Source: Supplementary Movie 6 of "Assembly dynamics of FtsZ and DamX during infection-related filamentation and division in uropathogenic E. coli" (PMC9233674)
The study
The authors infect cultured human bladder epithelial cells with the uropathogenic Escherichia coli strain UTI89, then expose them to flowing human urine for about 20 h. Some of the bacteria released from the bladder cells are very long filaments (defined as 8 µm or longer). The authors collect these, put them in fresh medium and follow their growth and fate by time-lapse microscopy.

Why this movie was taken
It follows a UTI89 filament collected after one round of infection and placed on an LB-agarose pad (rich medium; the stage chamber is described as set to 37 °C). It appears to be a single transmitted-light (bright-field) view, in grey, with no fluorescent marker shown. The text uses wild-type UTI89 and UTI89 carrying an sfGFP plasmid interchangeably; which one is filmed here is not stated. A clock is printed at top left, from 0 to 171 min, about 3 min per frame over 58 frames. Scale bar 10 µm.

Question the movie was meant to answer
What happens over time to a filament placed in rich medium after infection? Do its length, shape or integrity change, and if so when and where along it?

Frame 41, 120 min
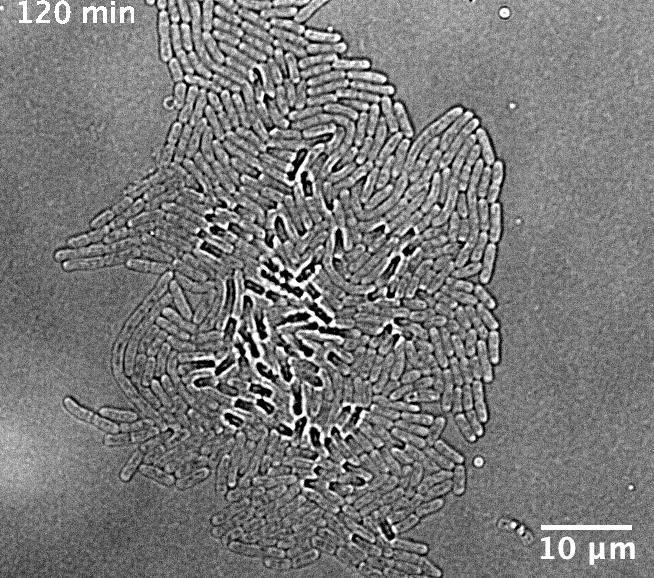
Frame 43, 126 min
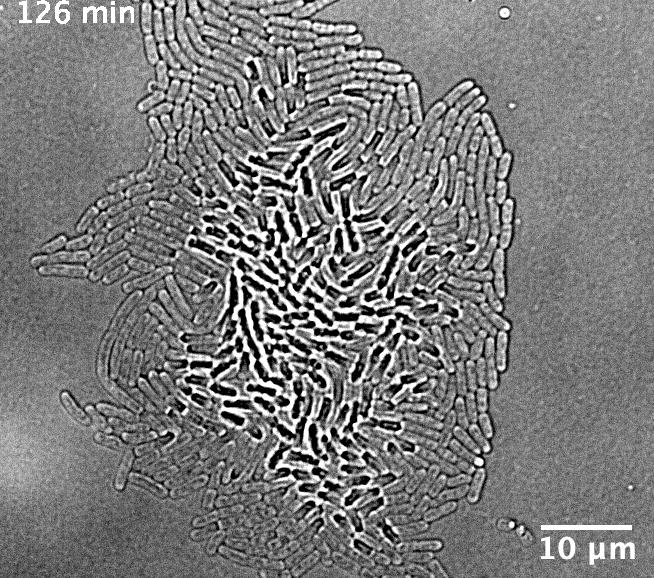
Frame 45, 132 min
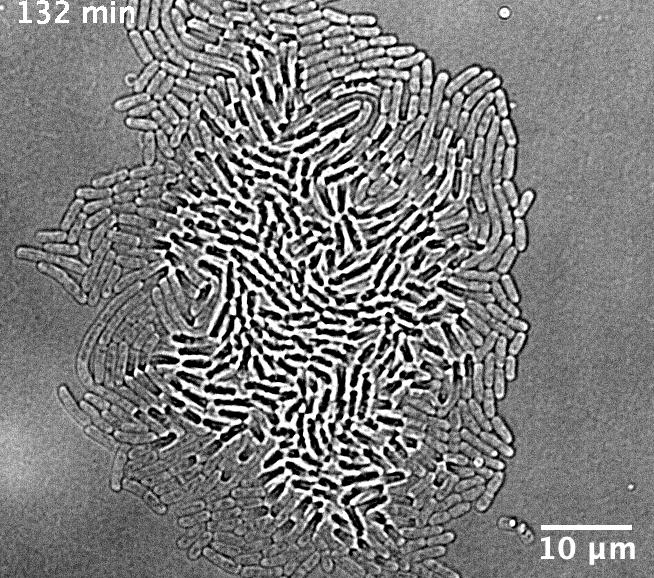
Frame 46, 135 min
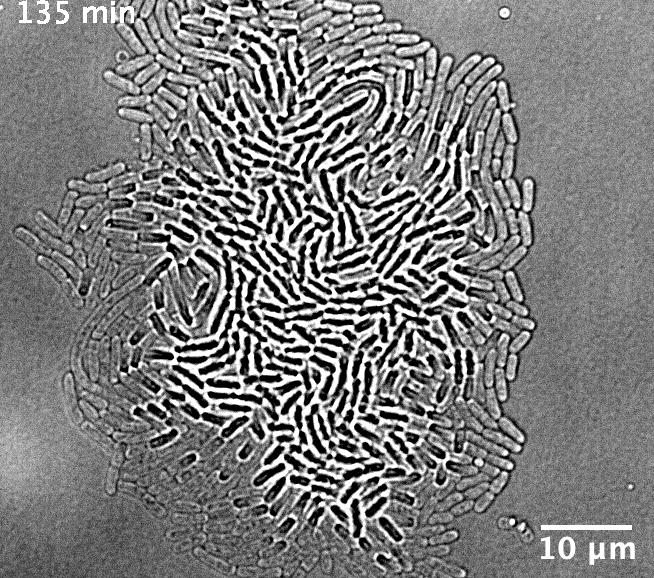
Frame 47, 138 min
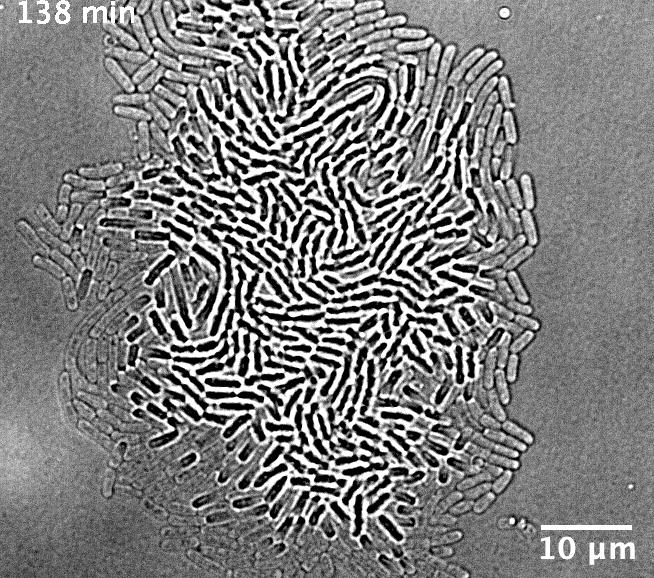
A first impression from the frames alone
Dark contrast may mark loss of agarose contact, spreading outward, instead of tilt alone. Frames: dark rods appear inside the colony at 108-120 min, merge by 126 min and near the right edge by 144-147 min. The first loose rods at 147 min are pale, those at 150-153 min are mixed, and by 156 min most are dark with bright rims, although many lie full-length and separate. So a rod need not be crowded or steeply tilted to look dark. Left-fringe rods free up at the same time. Inference: growth first pries the pad off the glass at the colony centre, the liquid gap then spreads past the margin, and freed cells darken because their height or surrounding medium changes. One delamination process could link the dome, the loose rods and the loosening fringe, which the notes treat mostly separately. Slow focus drift remains a competing cause.

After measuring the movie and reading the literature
Dark rods are probably cells out of focus
Rods in this colony probably look dark because they sit away from the plane in focus, first by piling into a second layer and later by coming loose after the gel pad appears to have shifted, so it is unlikely that this colony started a peeling that spread outward.

The observation holds, but three tests are missing: no heights were measured, no loose rod was tracked through a contrast change, and automatic scoring does not confirm the reversal at the final focus jump.

Dark rods appear at separate sites inside the colony, 3 segmented objects at 111 min and 136 by 126 min. The dark area grows almost to the right edge by 144-147 min. Loose rods are then seen outside, pale or mixed until 153 and mostly dark by eye from 156; 16 of 21 segmented objects are dark-cored at 159-165.

Dark most likely marks distance from the focal plane. The five specks that drift with the stage stay sharp to 165 min, so focus did not creep. In Supplementary Movie 4, at the same clock times, only about 6 of 110 loose objects are dark-cored. Opposite contrast argues against death or medium as the main cause. When the field defocuses at 168-171 the rods seem to reverse in both movies, but the scoring gives 3 of 3 dark in Movie 6, against what the image shows, so this part rests on the eye.

The spreading story fares less well. The two movies share an uneven drift within 2 px and the focus jump, so they are probably two fields of one slide. At 132-135 min the Movie 6 colony moves about 0.8 um and the one tracked Movie 4 bead moves the same way. Later steps do not match: the bead moves about 9 px per frame, the colony about 1.5. The Movie 4 filament is bent by 144 and rods arrive from about 150, although no filament divides there. A pad shift in both fields is a fair inference; a liquid gap, its cause and its reach are untested. An opening started by this colony is unlikely, about 0.12, yet fast dark growth at 132-135 and 150-156 keeps some link between the phases possible.

The early interior wave fits the known layer transition beneath agarose (PMC4208374, PMC5856753). The paper itself says crowded cells 'moved out of focus' in this movie. Figures 1 and 2 do not show the effect; Figures 3-7 and the supplementary figure pages were not viewed. What is left is a caution about this preparation: after about 132 min, positions and ancestry at colony margins in these two fields are uncertain. Beads on glass and in the pad, with z-stacks, would decide.

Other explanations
1. Slow focus drift, 108-165 min: 5 of 5 drifting specks in the two fields stay sharp to 165; 0.04. At 168-171 the whole field does defocus.
2. Delamination from this colony outward: for, inside-to-outside order, fringe loosening, fast dark growth at 132-135 and 150-156; against, scattered first sites, first two rods clear of the margin, and slip plus loose rods in SM4, whose only visible filament does not divide (1 field). Gap never imaged; 0.12. A joint effect of many colonies stays open.
3. Tilt or layering alone: fits the early phase; does not fit separate full-length dark rods; 0.05 as sole cause.
4. Physiology or death: against, opposite polarity in the two fields; no viability stain in these movies; 0.04.
5. Changed medium around the rods: the pad could have freed them into liquid, but this alone does not explain opposite polarity at the same clock times; 0.05 as main cause.

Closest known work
Nearest: PMC4208374 (opened). E. coli under agarose; confocal shows the second layer starting near the centre or where colonies meet, typically near 250 cells at 1.5% agarose; notes that focus affects spotting it in bright field. Same: layer transition. Differs: no pad slip or loose rods in the passages read; cell number at onset was not counted here, so size agreement is untested.
PMC5856753 (opened): polar adhesion sets when the second layer forms between glass and agarose; no pad detachment in the passages read.
PMC6180060, PMC3928359, PMC10853819: abstracts only.
Left as new: only a preparation artefact, a pad shift seen in two fields that are probably one slide.

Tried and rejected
Polarity scoring at 168-171 min disagrees with the images in SM6 and partly in SM4; reported as unconfirmed. SM4 objects scored at 138-147 (2-13 per frame, mostly dark-cored) precede most loose rods and are probably filament pieces or debris, so were not used. The left strip gave 1 object at 141, probably fringe. SM6 core shift at 108 min is unreliable (correlation 0.19). SM4 bead track dropped after 141 (peak falls from 251 to 104). Specks (506,16) and (476,460) dropped as focus controls.

